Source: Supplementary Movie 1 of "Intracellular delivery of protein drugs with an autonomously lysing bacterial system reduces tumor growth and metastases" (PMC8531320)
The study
The authors engineer an attenuated Salmonella enterica serovar Typhimurium strain, called intracellular delivering (ID) Salmonella, as a vehicle for protein drugs in cancer cells, and test it in cultured cells, microfluidic tumor masses and mice.

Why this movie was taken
It follows individual ID Salmonella and their GFP in live human MCF7 breast carcinoma cells. The bacteria make GFP constitutively (green) and carry the phage lysis gene LysE under the Salmonella PsseJ promoter. They were added at 25 per cell and had invaded before the clip starts; gentamicin was used against extracellular bacteria. One panel: transmitted light (grey) with GFP fluorescence overlaid, ×63 objective. The large transparent structures in the cells are nuclei; the cells themselves carry no fluorescent label. 33 images, 1 min apart, so about 32 min counted from the start of the clip; the time since infection is not given. No clock or scale bar is printed.

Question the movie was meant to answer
What happens over time to the bacteria inside the cancer cells, and where is the GFP signal found?

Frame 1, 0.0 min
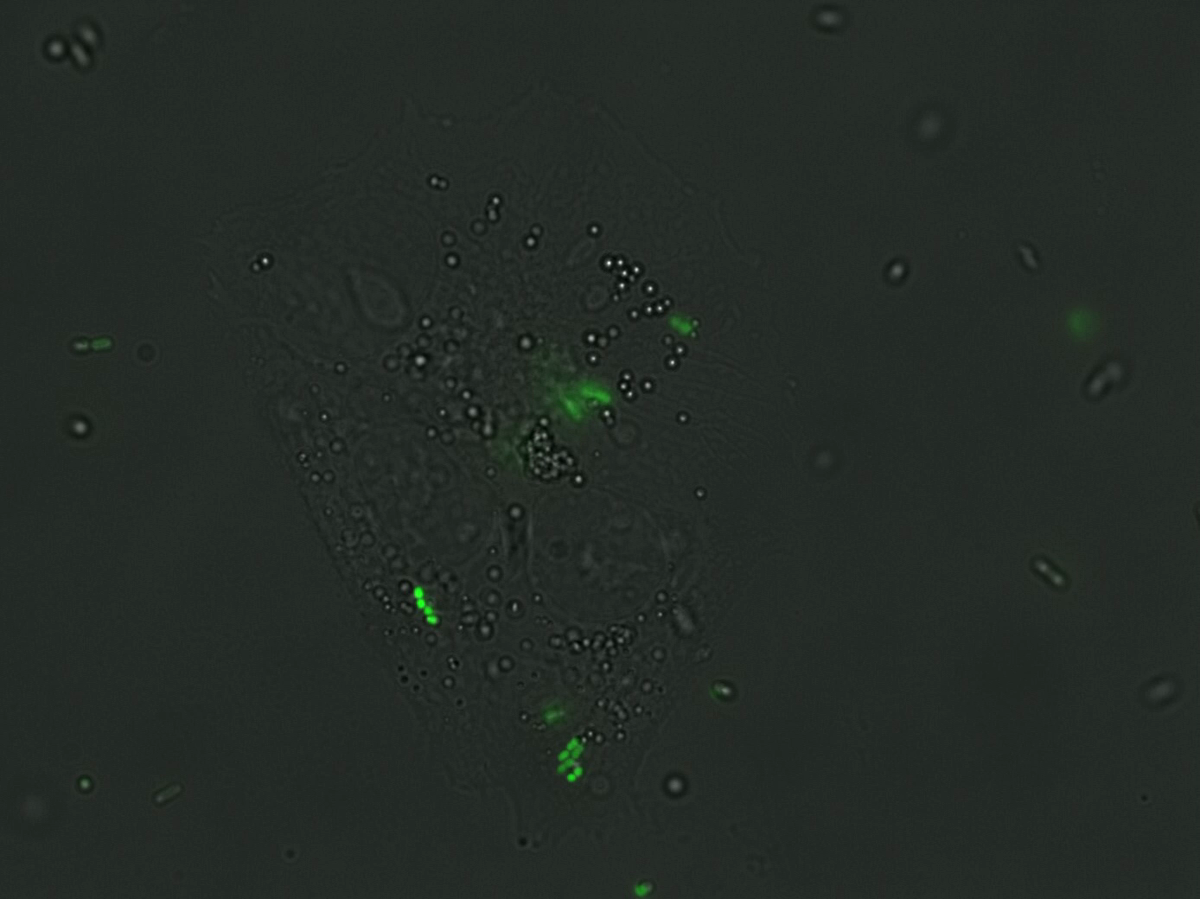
The system is a pathogen's infection programme turned into a delivery device. From other work, Salmonella enters epithelial cells by injecting effectors that ruffle the host membrane, then lives in a vacuole. Acid and scarce nutrients there switch on SPI-2 genes, including sseJ. In this strain PsseJ drives LysE instead; phage E-type lysis proteins block cell-wall synthesis, so growing bacteria burst. Because GFP is made constitutively, it reports an intact bacterium while confined to a rod, and should spread once the envelope fails. The test is whether it stays in the vacuole or reaches the host cytosol.

At the start, many bacteria are still intact. Four bright, sharply bounded bodies lie in a chain beside one nucleus, and a tight group of about seven or eight sits toward the lower end of the MCF7 cells; such grouping suggests division after entry, perhaps within shared vacuoles, though no vacuole membrane is resolved. Near the cell centre, elongated bacteria lie in a weak GFP haze, which could be released protein or simply bacteria out of focus. The host cells remain spread, with clear nuclei and abundant refractile granules, probably lipid droplets or vesicles. Rods outside are mostly dim, possibly gentamicin-killed or poor in GFP.

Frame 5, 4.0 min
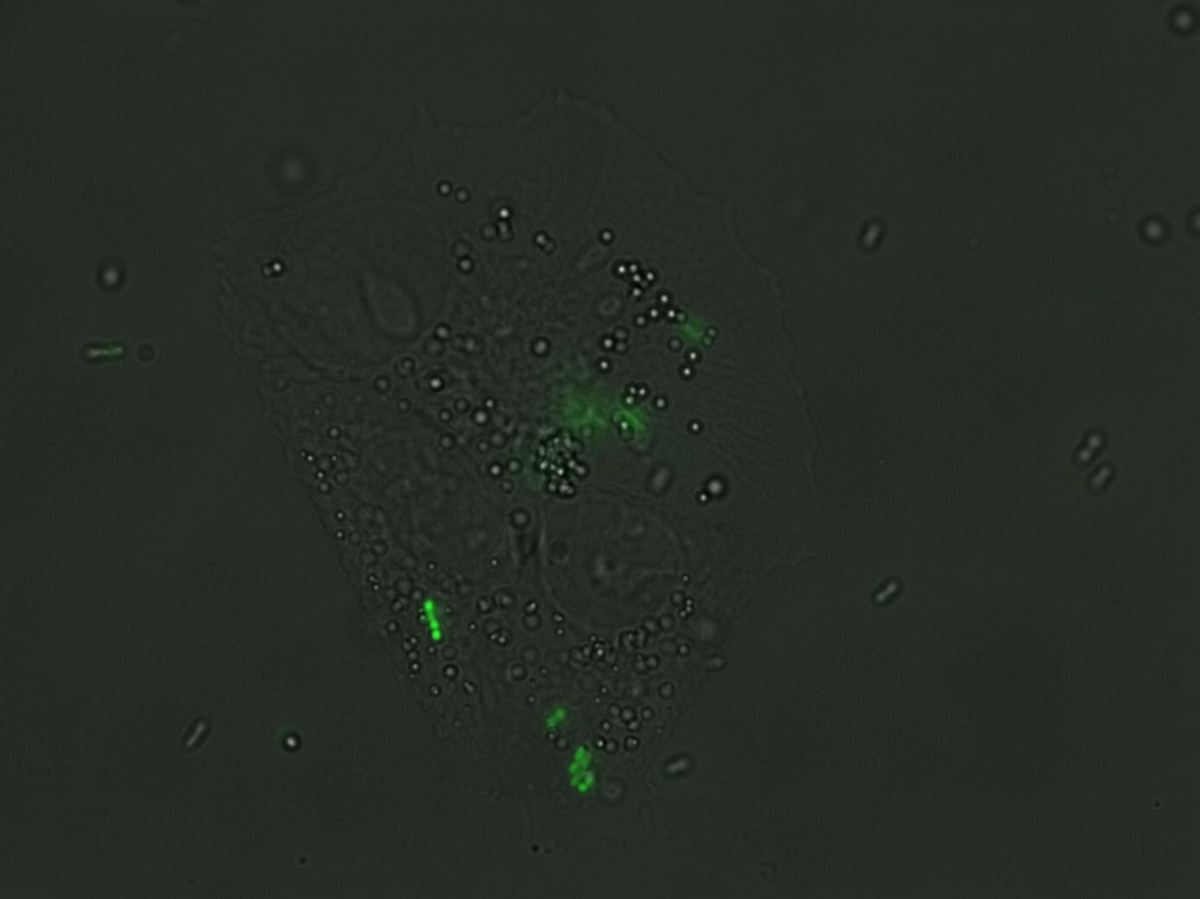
The bacteria probably stay intact here and slip out of focus together, rather than starting to lyse. The central ones look most like envelope failure: two elongated bodies lose their outlines within about two minutes, and by 4 min GFP lies in two weak, cloudy patches among the granules near the nucleus. Their summed GFP does not fall, however, and other bacteria soften in the same minutes. The pair near the upper granules loses about half its peak brightness by 3 min, the chain and the lower cluster lose a fifth to a quarter of theirs, and a rod resting outside the cells dims too. PsseJ responds to conditions inside the vacuole, so LysE should not act on an outside bacterium in step with those inside.

The chain beside the nucleus straightens but keeps its four bodies, and the lower cluster only rearranges slightly. The small pair above the cluster sharpens at 3 to 4 min against the general trend, so single bacteria also turn or change height within the host. GFP does not visibly rise across the rest of the cytosol.

The host's nuclei and spread shape are unchanged.

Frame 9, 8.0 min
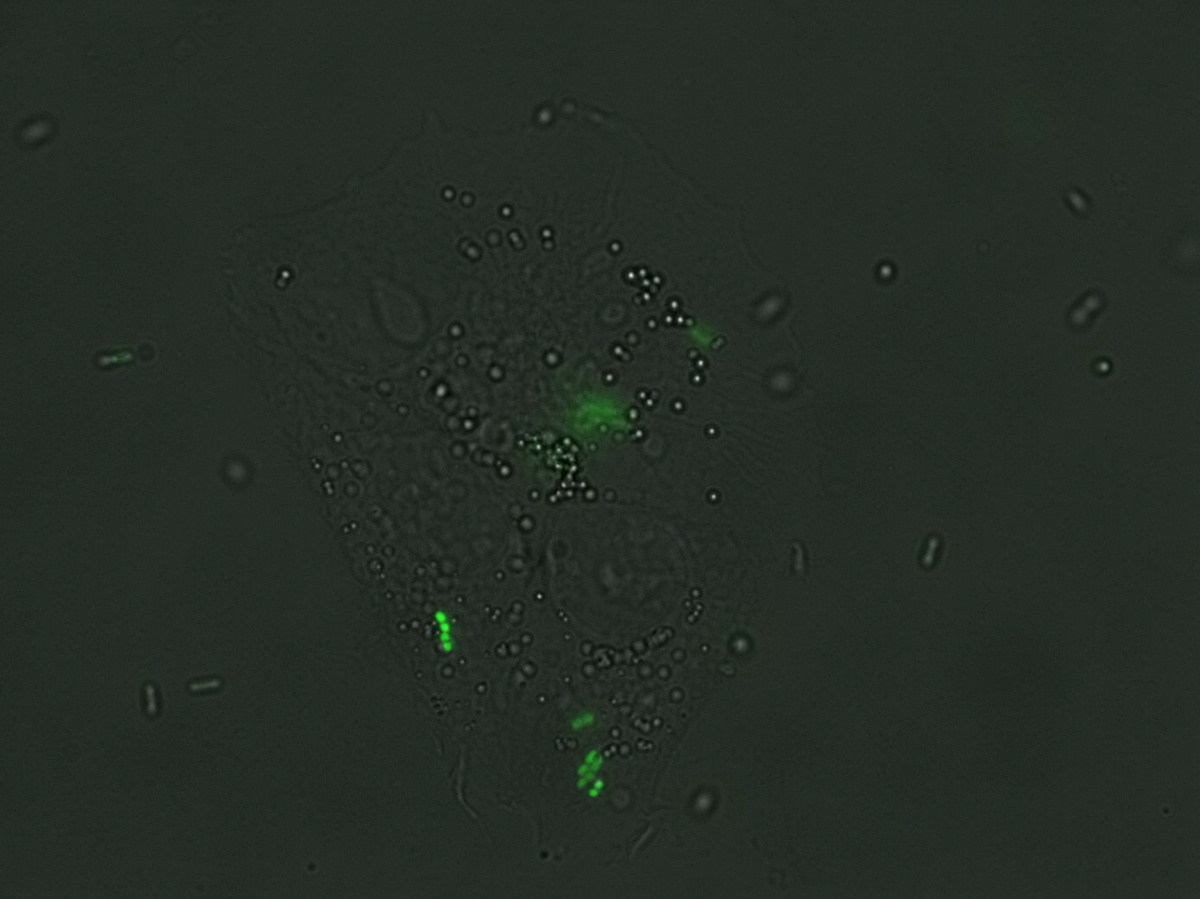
No bacterium clearly lyses in this interval, and the central GFP still behaves as if held back. The two GFP clouds draw together into one soft patch above the granule cluster, but the patch persists for minutes. GFP free in the cytosol should spread through a cell within seconds to tens of seconds, so this pool is probably still held in a vacuole or inside bacteria lying out of focus. The small pair above the lower cluster supports the second reading: it blurs into a haze at about 5 to 6 min, then returns as a short, defined body by 8 min, which a burst bacterium could not do.

The chain bends slightly and the lower cluster shifts, yet both keep GFP in discrete bodies, so their envelopes probably hold. The host granule cluster loosens, consistent with active organelle transport, while nuclei and cell spreading remain unchanged.

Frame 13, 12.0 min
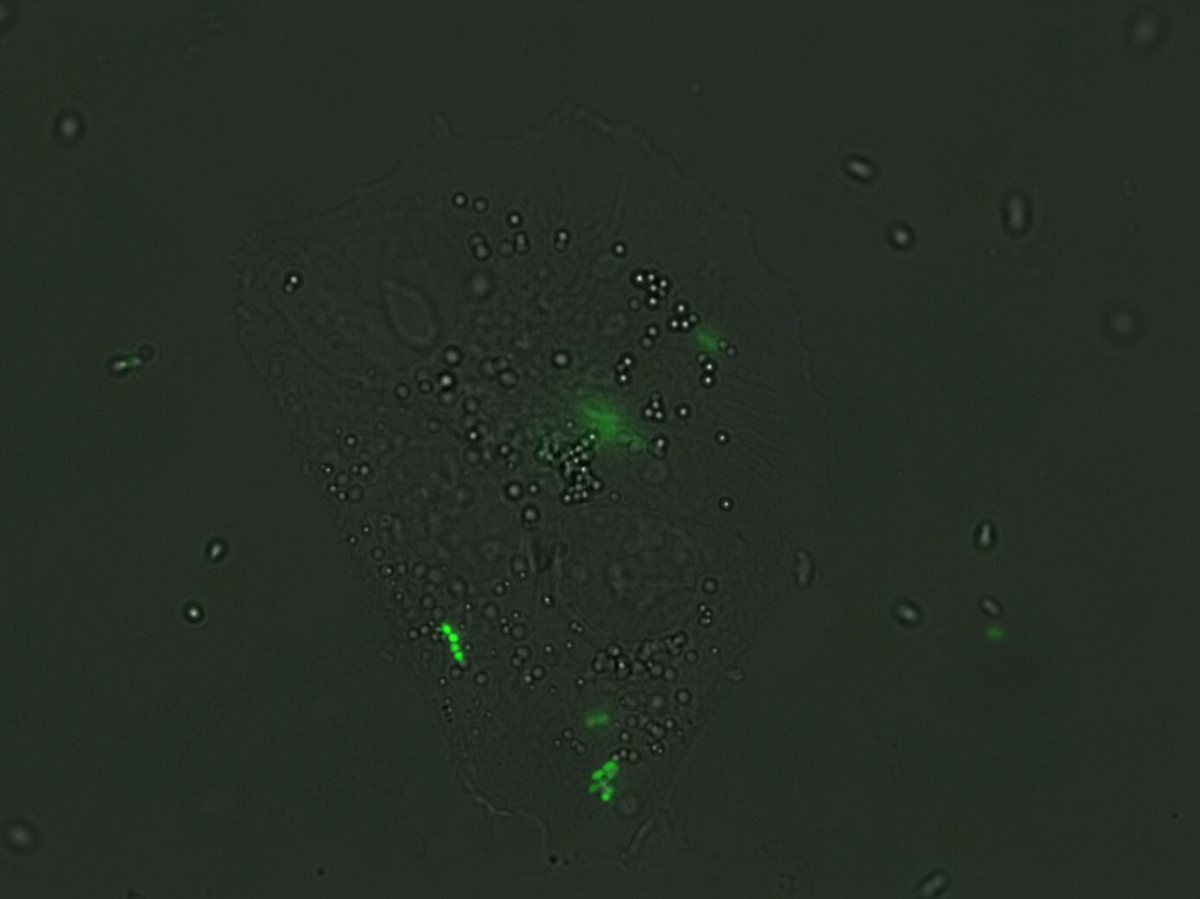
The intracellular bacteria remain confined, and none clearly lyses in these four minutes. The chain beside the nucleus flexes but keeps its four bright, separate bodies, and the lower cluster loosens and regroups with its GFP still in compact bodies; host organelle movement could be jostling both. The small pair above that cluster dims and softens from 10 min, but it recovered from a similar blur earlier, so this is not yet evidence of envelope loss.

The central GFP patch persists and extends a short streak along the granules without filling the cytosol. That again favours GFP held in out-of-focus bacteria or a vacuole over freely diffusing protein.

Outside, most rods change position every minute, by swimming or drifting, while the intracellular groups keep their places. A few carry clear GFP, so my description of the outside rods as possibly gentamicin-killed was too broad; movement alone does not prove viability. The host remains spread with intact nuclei, though its lower margin remodels slightly.

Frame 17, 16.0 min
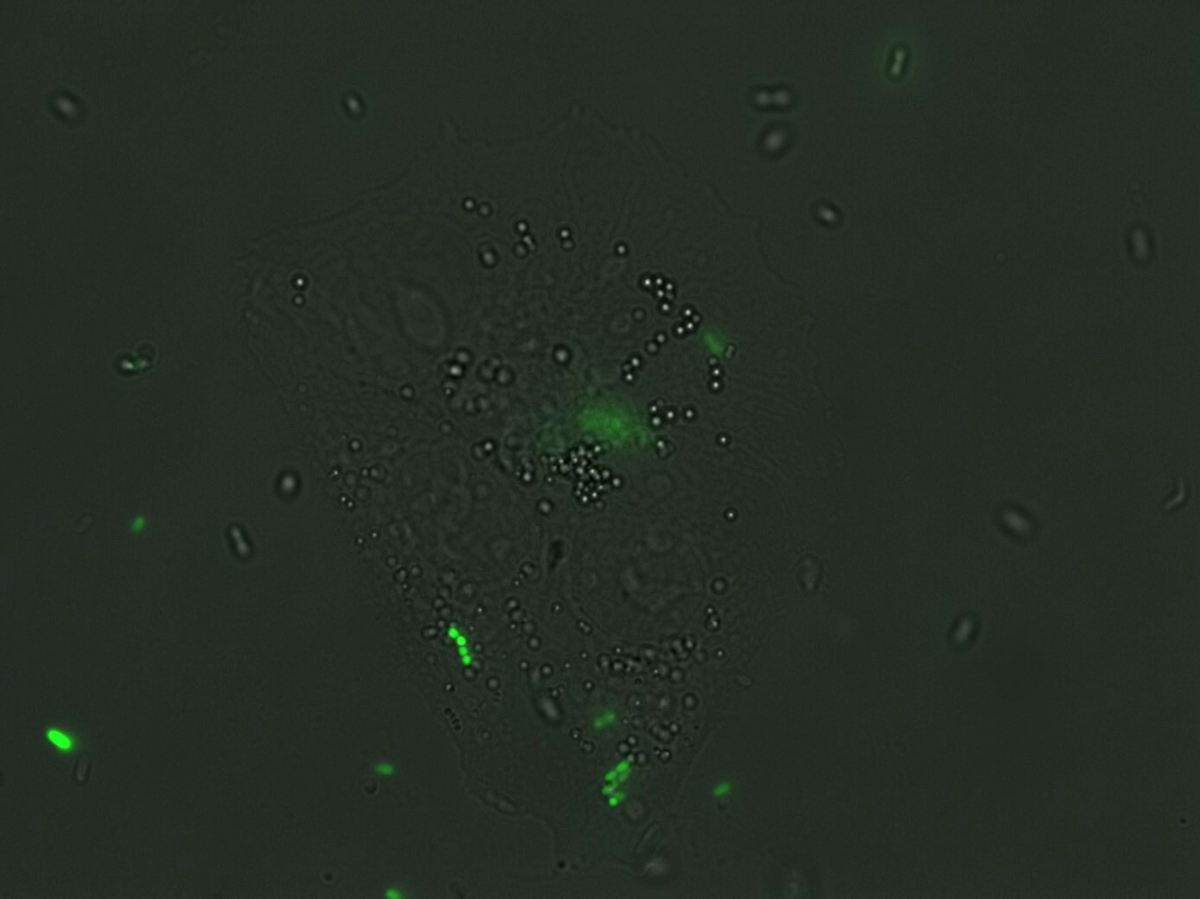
The bacteria in the lower MCF7 cell still hold their GFP, and a faint glow around them is probably not release. At 16 min a weak GFP haze appears over the cytoplasm beside the lower cluster and out toward the margin, as protein leaking into the cytosol might. It surrounds a blurred rod lying over that part of the cell, however, with another blurred body near the margin, so it is probably their out-of-focus light. The cluster stretches into a looser group, but its bodies stay discrete and are no dimmer than at 12 min. A bacterium opened by LysE inside a failed vacuole should lose its own brightness as the cytosol gained some.

The chain beside the nucleus keeps four bright bodies, showing no loss of GFP. The central patch broadens and softens but stays beside the granules, still suggesting confinement or defocus.

Outside, one rod arriving at 16 min is far brighter than its neighbours. GFP content therefore varies widely, and a dim bacterium need not have lysed.

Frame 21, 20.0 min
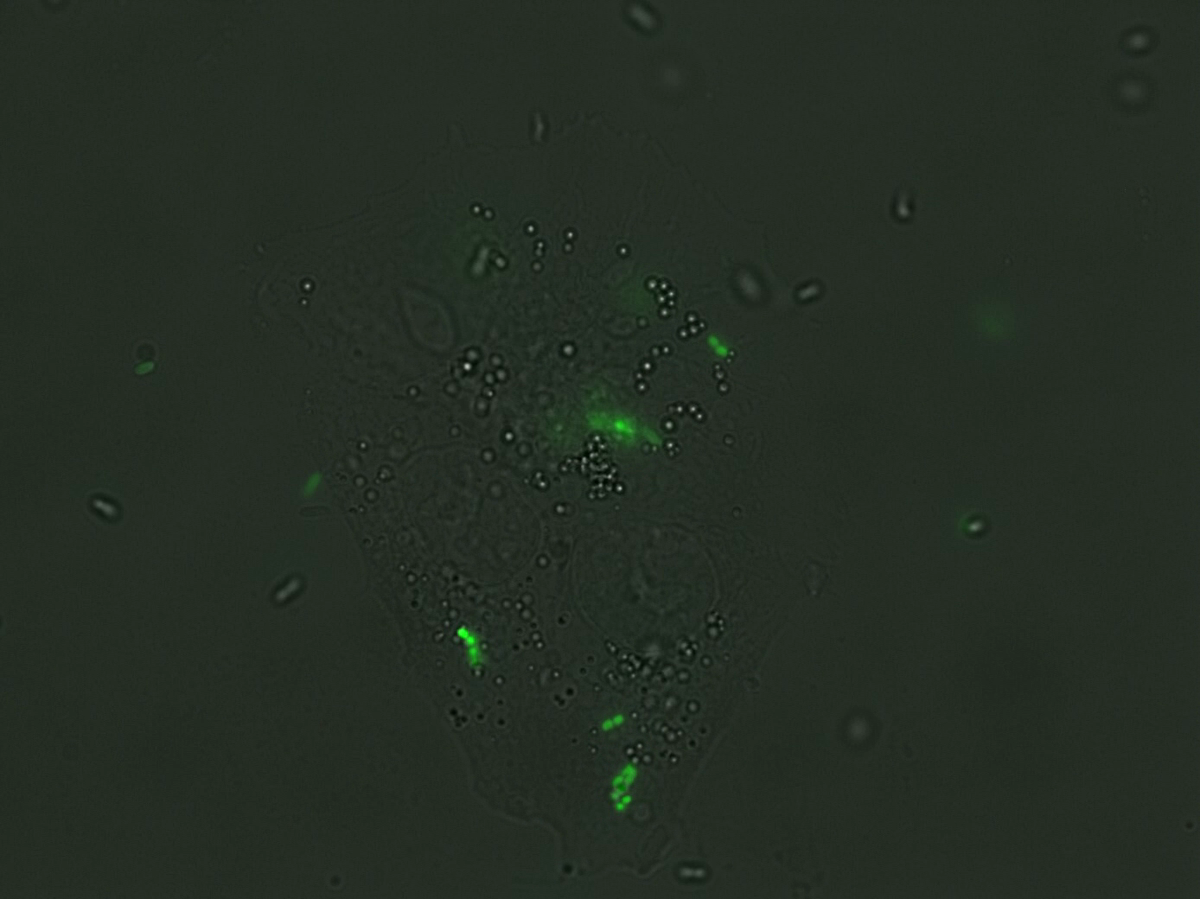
The GFP in the cell centre now looks more like intact bacteria than released protein, because the focal plane is moving through the cells and reaching them. Over four minutes the soft central patch condenses into a bright streak with a compact core. In the same minutes the pair near the upper granules resolves into two bodies, and the pair above the lower cluster sharpens; each more than doubles in peak brightness. Freely diffusing GFP would not gather again like this. Some haze around the central core remains unexplained.

The chain beside the nucleus shows the opposite side of the same shift. Its upper bodies stay bright, but the end toward the cell margin blurs and its bodies merge at 20 min, just as granules near that end turn from bright to dark. The chain's summed GFP has not fallen, so defocus is more likely than envelope failure. The lower cluster keeps discrete bodies.

At 20 min a weak haze covers the lower nucleus and the cytoplasm around it. A blurred body lies over the cell there, so this is probably light from a passing bacterium rather than GFP entering the cytosol. The host stays spread, with visible nuclei.

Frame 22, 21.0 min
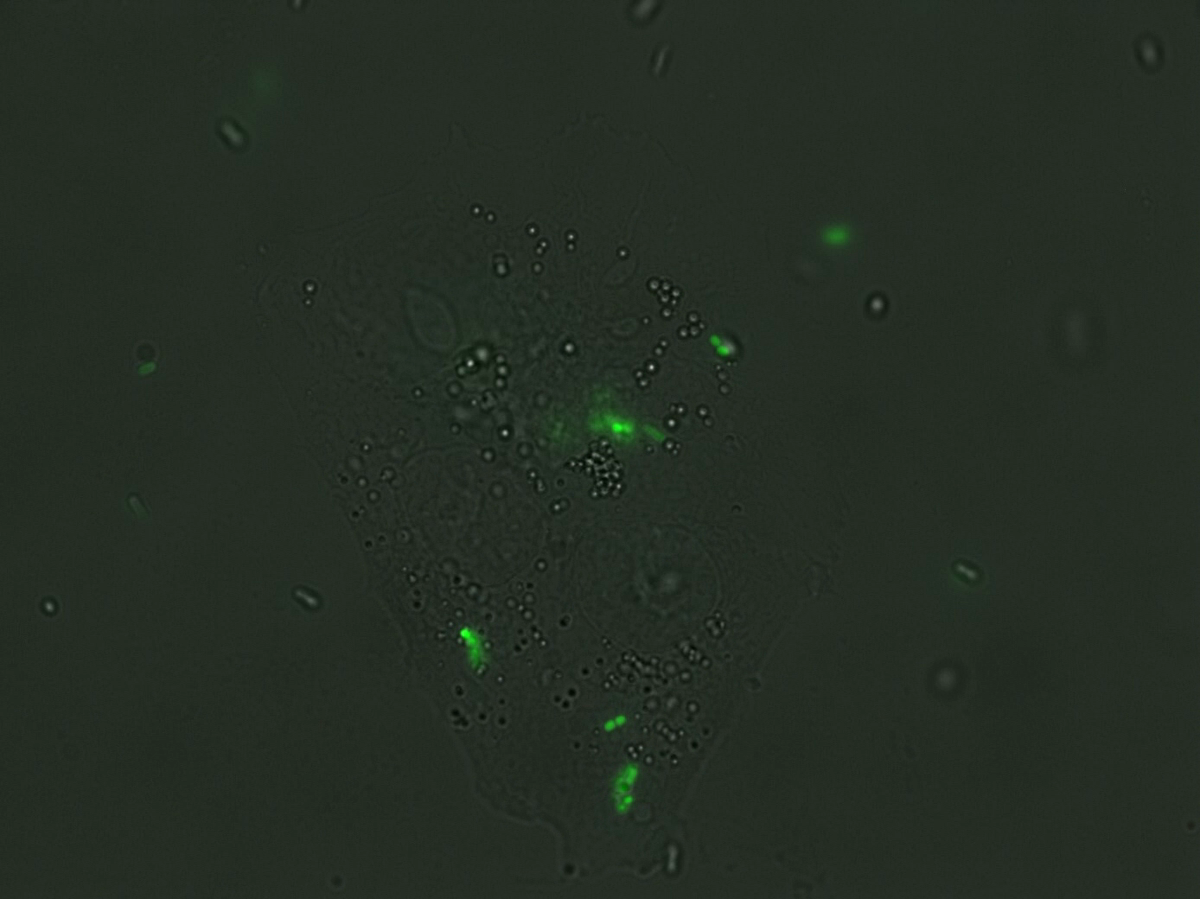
The central bacteria now separate into recognisable individuals: the streak of the previous minute becomes a bright compact core, perhaps two bodies end to end, and a dimmer rod lying apart near the granules. A rod with an outline still holds its GFP, which strengthens the case for intact bacteria here. Fainter mottled haze remains to one side of and above the core; it could be defocused bacteria or protein held locally, but it does not spread through the cytosol.

In the chain beside the nucleus, the end body stays bright and sharp while the rest remains blurred for a second frame. The chain's summed GFP is close to its earlier level, and more granules in the same part of the cell have darkened, so these bacteria are probably leaving focus from the marginal end first. A little leakage held in place would look similar. The lower cluster softens slightly but keeps its GFP, while the pair above it becomes sharper.

A refractile body, probably a passing extracellular bacterium, now overlaps the pair near the upper granules, which keeps its GFP. The host shows no clear change.

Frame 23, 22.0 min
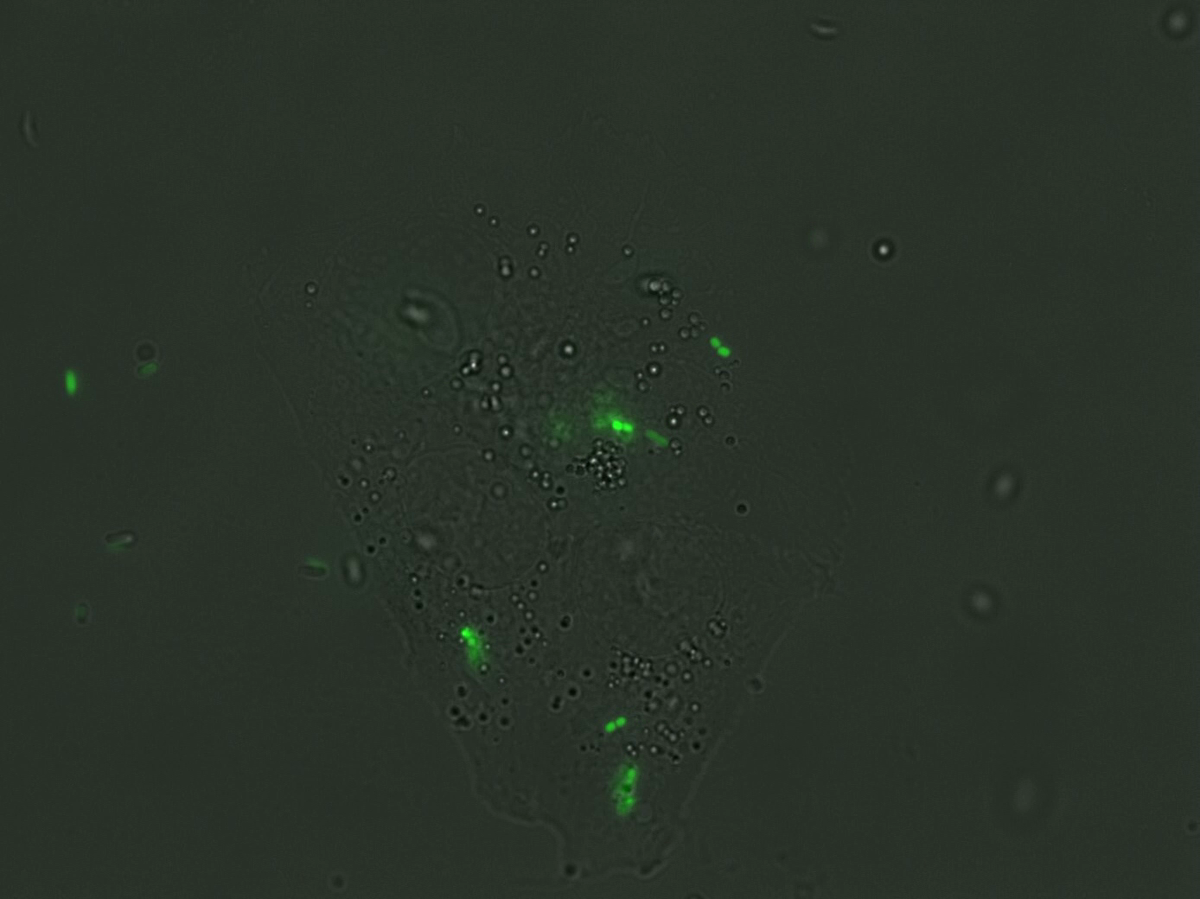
The central bacteria are intact enough to be counted: the bright core resolves into two short bodies end to end, as I suspected a minute ago, with the dimmer rod still separate beside the granules. Such a pair is probably a cell that has recently divided or is dividing. LysE-type proteins kill by blocking wall synthesis at division, so these could be susceptible, but both still hold their GFP. The mottled haze around them keeps its place, so it is either GFP held locally or bacteria in another plane.

In the chain beside the nucleus, a second body becomes distinct behind the bright end one, while the far end stays hazy for a third frame. Its GFP is spread out but hardly reduced in sum, and neighbouring granules keep darkening, so tilt out of focus remains the better reading. The lower cluster keeps discrete bodies but begins to blur in the same way, while the pairs above it and near the upper granules are at their sharpest. These groups therefore probably sit at different heights.

The refractile body has left the upper pair, confirming a passing object. A faint glow near the upper nucleus surrounds a newly arrived blurred body, probably another passing bacterium rather than released GFP.

